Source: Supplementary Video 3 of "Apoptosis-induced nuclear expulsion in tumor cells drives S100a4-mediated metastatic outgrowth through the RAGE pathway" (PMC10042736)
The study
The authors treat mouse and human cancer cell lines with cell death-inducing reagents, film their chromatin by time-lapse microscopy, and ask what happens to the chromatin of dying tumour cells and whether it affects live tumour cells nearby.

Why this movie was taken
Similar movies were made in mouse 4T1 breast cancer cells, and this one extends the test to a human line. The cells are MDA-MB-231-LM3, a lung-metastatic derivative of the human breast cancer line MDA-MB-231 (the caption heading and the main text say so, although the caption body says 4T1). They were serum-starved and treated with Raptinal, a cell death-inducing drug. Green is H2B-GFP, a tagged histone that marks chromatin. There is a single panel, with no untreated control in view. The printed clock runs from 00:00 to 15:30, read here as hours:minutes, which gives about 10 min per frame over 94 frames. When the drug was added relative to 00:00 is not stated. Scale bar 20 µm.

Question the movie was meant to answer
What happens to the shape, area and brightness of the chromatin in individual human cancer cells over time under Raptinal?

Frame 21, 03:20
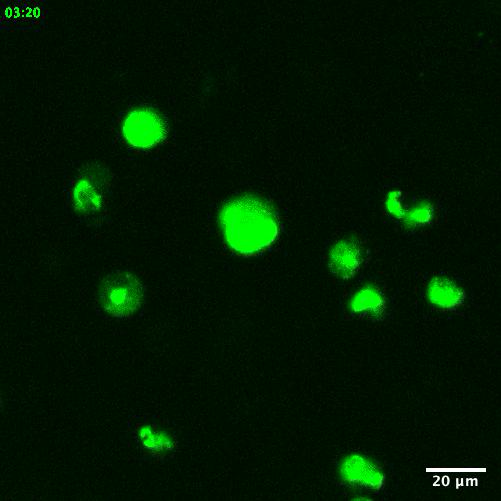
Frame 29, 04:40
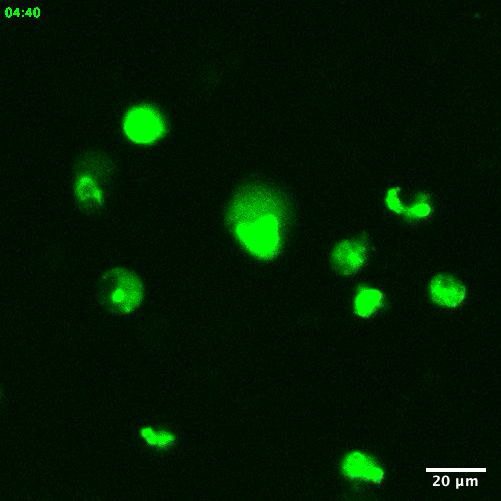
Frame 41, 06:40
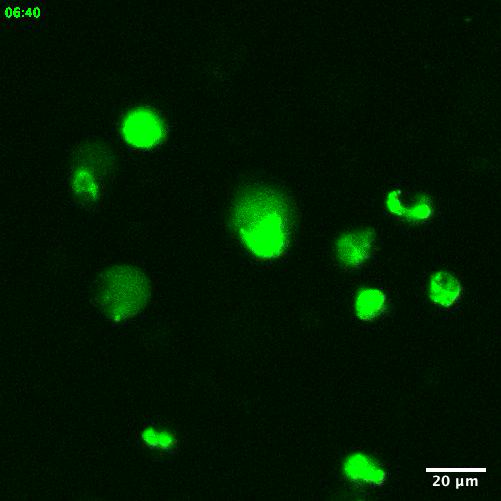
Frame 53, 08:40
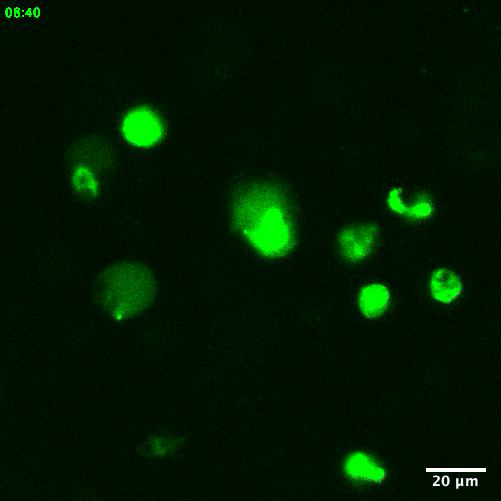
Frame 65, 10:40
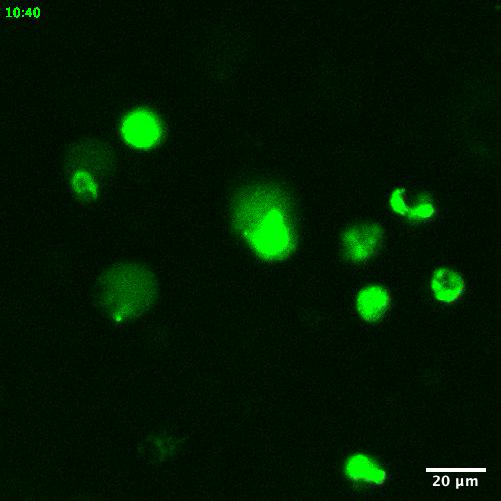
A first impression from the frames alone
Two separate chromatin beads burst in the same 10-minute interval. Seen: two compact, well-resolved beads tighten and become more distinct until 08:00. By 08:10 both have lost compaction, and by 08:20 only a dim ragged patch remains. Inference: if each bead were held by its own envelope, independent failures would be unlikely to coincide after more than eight hours of persistence. A shared trigger, probably plasma membrane rupture with ion and water entry or loss of a common cytoplasmic condition that keeps cut chromatin collapsed, fits better. This makes the cell a natural internal test of whether decondensation is triggered at the cell or nuclear-fragment level.

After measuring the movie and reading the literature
Two chromatin beads loosen together in one cell
In one dying human cancer cell, two tight chromatin beads loosened within the same ten-minute step, possibly because the whole cell ruptured (not tested), but in two of two mouse cells that could be compared the fragments loosened in stages, so loosening together is not a rule.

The cause of this event was not tested: the movie has no dye, no transmitted light, and one frame per 10 min. What is seen is one event in one cell.

A small dying MDA-MB-231-LM3 cell carries a nucleus that slowly pinches into two chromatin beads. They are joined until about frame 41 and distinct only over frames 43-49. Signal is steady for hours. Between 08:00 and 08:10 both lose compaction, and by 08:20 one dim ragged patch remains. Neighbouring nuclei are steady, so general focus, gain or bleaching does not explain it. The observation is confirmed.

The synchrony has limits. At the single intermediate frame the left bead keeps about 75% of its measured signal and the right about 45%, from clipped starting values. Blur alone explains the valley between them, so a connecting bridge is neither shown nor excluded. One connected nucleus with one envelope failure remains a serious rival.

A cell-level event is my best guess for this cell. Both beads shift about 9-10 px in that step while neighbours shift about 2 px, and the remains share one territory. Tumbling of the cell could add to that shift.

The 4T1 Raptinal movie has transmitted light and speaks against a general rule. Two multi-fragment cells loosened, and 0 of 2 did so together. In the first, right-hand beads spread at frame 51 and a bleb is first visible at frame 52, so the bleb is not shown to come first. The larger beads follow gradually: bright area falls from frame 56, and the lower bead's peak drops at frame 60, about 40 and 80 min after the bleb. The second loosens in stages, but it rotates. A third loses its rounded outline around frames 126-129 while its beads are compact at frame 146. A Padi4-knockout cell shows a ghost bleb with compact chromatin. Visible blebbing or collapse therefore did not suffice in these cells. They are a different species, and membrane integrity was not measured.

The paper reports fragmentation followed by expulsion, shows one chromatin area per cell, and argues against coupling to general lysis. PMC4649531 describes abrupt swelling with DNA release in dying HeLa cells, without nuclear fragments to compare. What is left as new is only the relative timing of sibling fragments, in three cells. I did not find it in six searches, a weak negative; Fig. 2 and Extended Data Figs. 1 and 3 were not opened.

Verdict: a real single event with an over-general reading. Fast imaging with an impermeant dye in cells with several fragments would decide it.

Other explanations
1) The beads are one still-connected nucleus, so one envelope failure opens both; about 25%. For: one bilobed body until about frame 41, the valley never reaches background before the event, one patch afterwards. Against: nothing decisive; blur alone explains the valley. 2) Separate failures, or a short cascade, inside 10 min; about 12%. For: 75% versus 45% of signal kept at frame 50, and staged loosening in 2 of 2 4T1 cells. Against: abrupt transitions are few in this field (frames 50, 67, 79); no coincidence probability was calculated. 3) Focus change or leaving the plane; about 3%. For: the beads moved 9-10 px in that step, so tumbling of this one cell may contribute. Against: neighbours are steady, and a textured remnant persists to the end. The first reader's independence argument is weak: n = 1, and lobes of one nucleus in one cell are not independent.

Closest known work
Nearest opened: PMC10042736 (source): fragmentation then expulsion, scored per cell. Nearest outside paper opened: PMC4649531 (keyword passages): dying HeLa cells shrink, then swell abruptly with DNA release, attributed to Cl-/Na+ influx and water entry; staurosporine-treated HeLa nuclei there were not fragmented. PMC12401683 (keyword passages): NINJ1 and lysis of apoptotic bodies; no per-fragment compaction in passages read. PMC4807926 (keyword passages): ions and water through apoptotic condensation in H2B-GFP HeLa; no re-expansion in passages read. Abstract or opening only: PMC3694102, polyamines and divalent cations; PMC6817590, calcium, PAD4 and calpain. What is left as new: only the relative timing of sibling fragments, in 1 human and 2 mouse cells.

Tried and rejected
Focus loss, bleaching, duplicate frames and gain change. A fixed split line misassigned signal when both beads moved and was replaced by watershed. Neither a bridge nor a gap can be claimed. The ring-like nucleus that loosens in one step at frame 79 was not counted, because its clumps are not separate. The two-lobed crescent at upper right stays compact to frame 94 (a check and the frames supplied), so it gives no event. The solid nucleus at frame 67 loosens with little loss of signal (about 101k before and after), unlike this cell. Another 4T1 cell with beads merging into the main mass was not scored. In the second 4T1 cell rotation makes bead identities inferred. A pair of diffuse spheres was already expanded and could not be timed. My earlier statement that the two largest 4T1 beads stay compact for 80 min was too strong: bright area falls from frame 56.

